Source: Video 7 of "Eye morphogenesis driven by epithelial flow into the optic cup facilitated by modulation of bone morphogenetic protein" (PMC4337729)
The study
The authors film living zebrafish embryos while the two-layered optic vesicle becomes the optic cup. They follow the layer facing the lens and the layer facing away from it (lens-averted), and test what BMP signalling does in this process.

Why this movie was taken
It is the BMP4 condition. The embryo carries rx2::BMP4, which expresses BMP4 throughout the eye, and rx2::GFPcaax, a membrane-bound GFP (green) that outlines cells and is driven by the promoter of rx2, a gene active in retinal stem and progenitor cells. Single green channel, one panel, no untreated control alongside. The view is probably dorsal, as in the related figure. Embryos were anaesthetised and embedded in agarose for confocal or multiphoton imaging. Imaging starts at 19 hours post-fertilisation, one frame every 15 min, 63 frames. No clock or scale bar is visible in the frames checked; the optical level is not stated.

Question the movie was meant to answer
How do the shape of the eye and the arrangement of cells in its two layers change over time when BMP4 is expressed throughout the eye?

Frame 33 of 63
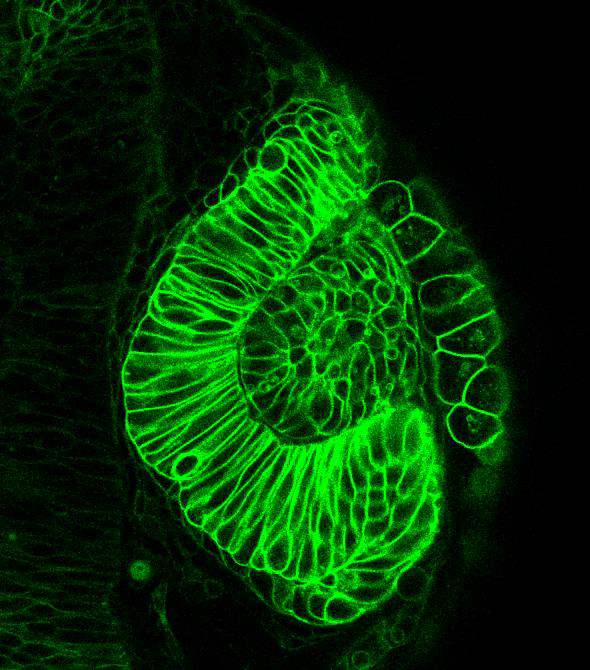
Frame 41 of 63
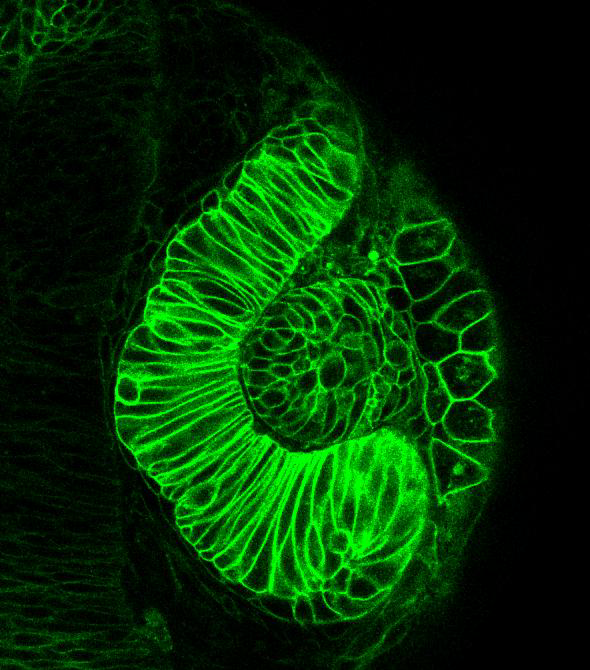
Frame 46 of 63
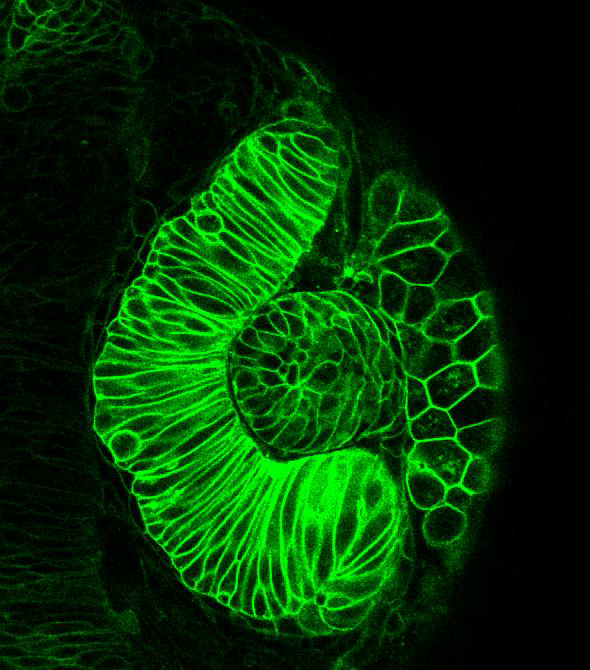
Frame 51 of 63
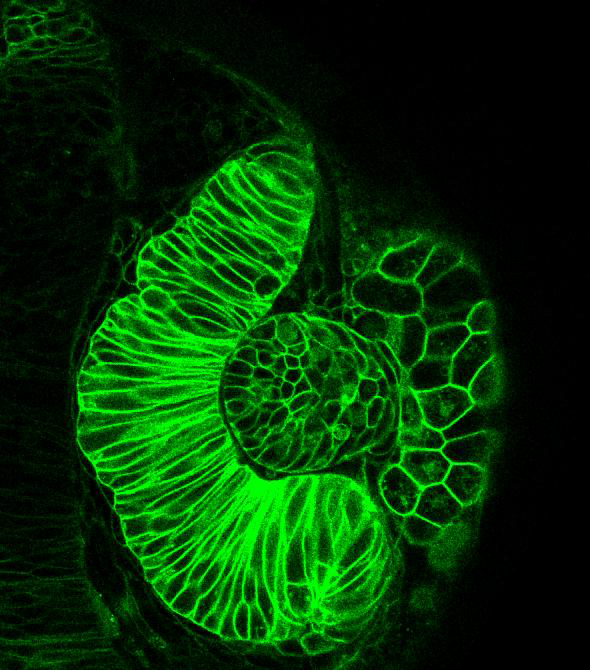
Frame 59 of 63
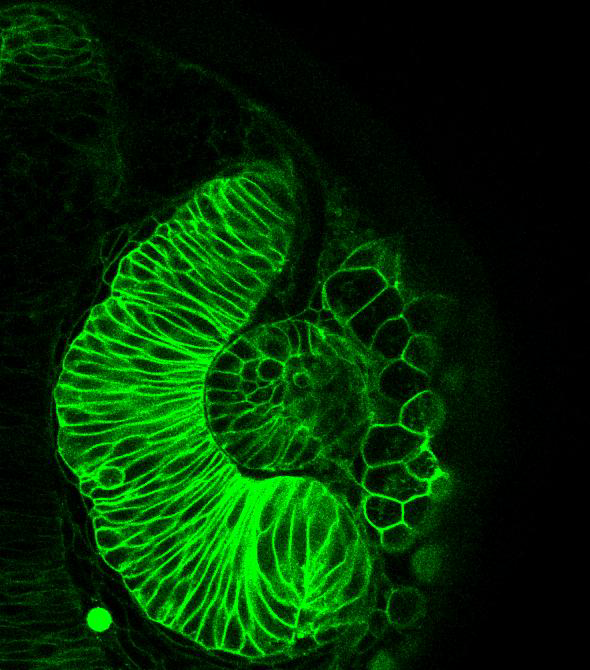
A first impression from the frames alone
A thick, strongly rx2-positive columnar layer stays outside the cup at one rim only and keeps an apical seam with the retina. Seen: an oblique seam (about frames 29-38) contracts to a focus (about 41-52) and later reads as a short straight seam (59-63). Columns converge on it from both the retinal side and the outer side to the last frame. The anterior arm shows a single columnar row and no such second layer. Known: in normal zebrafish much of the lens-averted layer moves around the rim into the cup. Inference: flow stalls locally under BMP4, and the stranded cells take on a retina-like columnar form instead of flattening as pigment epithelium. The one-sidedness suggests that the excess BMP matters most where rim flow is largest.

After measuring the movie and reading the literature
BMP4 strands retina-like cells outside the eye cup
When BMP4 is made throughout the young fish eye, a block of retina-like cells at the back rim stays folded outside the cup instead of moving in, which is what the source paper itself reports.

What this movie cannot show comes first. It is one plane of one embryo, with no apical or fate marker, and no cells were tracked. Cause and fate come from the paper.

In a normal zebrafish eye, much of the layer facing away from the lens moves around the rim and becomes retina. With BMP4 made throughout the eye, a second thick layer of columnar, rx2-reporter-positive cells stays folded outside the retina at the posterior (temporal) rim, meeting it at a bright seam from about frame 29 to the end. Its columns differ in direction from the retinal ones by 46-63 degrees in 7 of 7 frames tested. They are nearly as bright as the retina.

The same test on control Video 1 finds two column families in 3 of 3 early frames (22-32) and in 0 of 2 late frames (48, 58). So the double rim is a normal passing state, and its persistence is what is abnormal. It has gone by about 28 hours in the control and is still there at 34.5 hours here. The fold also persists in BMP4 Videos 9 and 6. Video 10 does not resolve it. Control Video 8 lacks it late.

Several results go against the first reading. The anterior arm has an outer layer at frame 30. The paper marks the unintegrated domain at both ends of a more ventral level and describes a milder nasal misfold. 'One rim only' therefore holds for this plane, late. The claim that stranded cells switch to a columnar form is not needed: they are already elongate at frame 34. My late nasal orientation test was uninformative, because its boxes sat at the eye edge.

The best explanation is failed flow of prospective retina around the temporal rim. The paper supports it with vsx1/vsx2 in the fold, laminin along it and lateral controls. An oblique cut alone is unlikely given two viewing directions and two depths. Trans-differentiation is unlikely, although vax2 is narrowed as well as kept. The temporal bias fits stronger temporal fsta and bambi, as the paper says, and this movie cannot separate that from the reader's greatest-flow idea.

The finding is in the source paper. The text on Videos 6 and 7 states it, and Figure 6-figure supplement 3, from this recording, draws the border along this seam. Later studies give related outcomes by other routes.

The outer limb may shrink from 7334 to about 5100 pixels over frames 30-46, but a 4-pixel outline error makes these overlap, so incomplete flow remains only a possibility.

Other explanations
1) Oblique section of ordinary retina or the fissure margin: would put two column families in one slice. Needs a z-stack, which I cannot run. Against: fold in lateral view, at ventral and central/dorsal levels of this recording, laminin around it. About 5% as whole explanation.
2) Developmental delay: the control passes through the same state at about 21-26 hpf. Against: resolved in the control by about 28 hpf, persists to 34.5 hpf here, still folded in hatchlings. One control embryo at this view; temperature and stage are not matched by me. About 2%.
3) Pigment epithelium turning into retina: would start flat. Against: elongate, rx2-positive cells from the start of the double layer. The paper argues the same and cites vax2, though its own panels show a narrower vax2 domain in BMP4 embryos, so some patterning change is not excluded. About 1%.
4) Why temporal: the first reader says greatest flow; the paper says the severity follows fsta level, and fsta, bambi and pSmad are stronger or only temporal. These cannot be told apart here.

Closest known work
PMC4337729 (source, opened; text read through the BMP results, and by keyword elsewhere): same movie, same seam, same explanation, temporal bias and retinal identity. Nothing of the finding is left as new; only the in-plane area trend is not plotted there, and it is not secure. PMC6395882 (opened, passages): heat-shock bmp4 gives large ectopic putative neuroretina; porcupine inhibition gives nasal and temporal ectopic domains; different induction. PMC5380436 (opened, passages): laminin or ezrin knockdown blocks rim migration and stranded cells still take on neuroepithelial form; same logic, no BMP.

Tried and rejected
Seam as saturation or splice artefact: rejected. Double rim as BMP4-specific at all stages: rejected, control Video 1 has it in 3 of 3 early frames tested. Anterior arm never has an outer layer: rejected (frame 30). Outer-limb shrinkage by a third: downgraded, outline error of 4 px makes the values overlap. Late nasal orientation test: not informative, boxes at the eye edge. Cell tracking not attempted: one plane at 15 min.

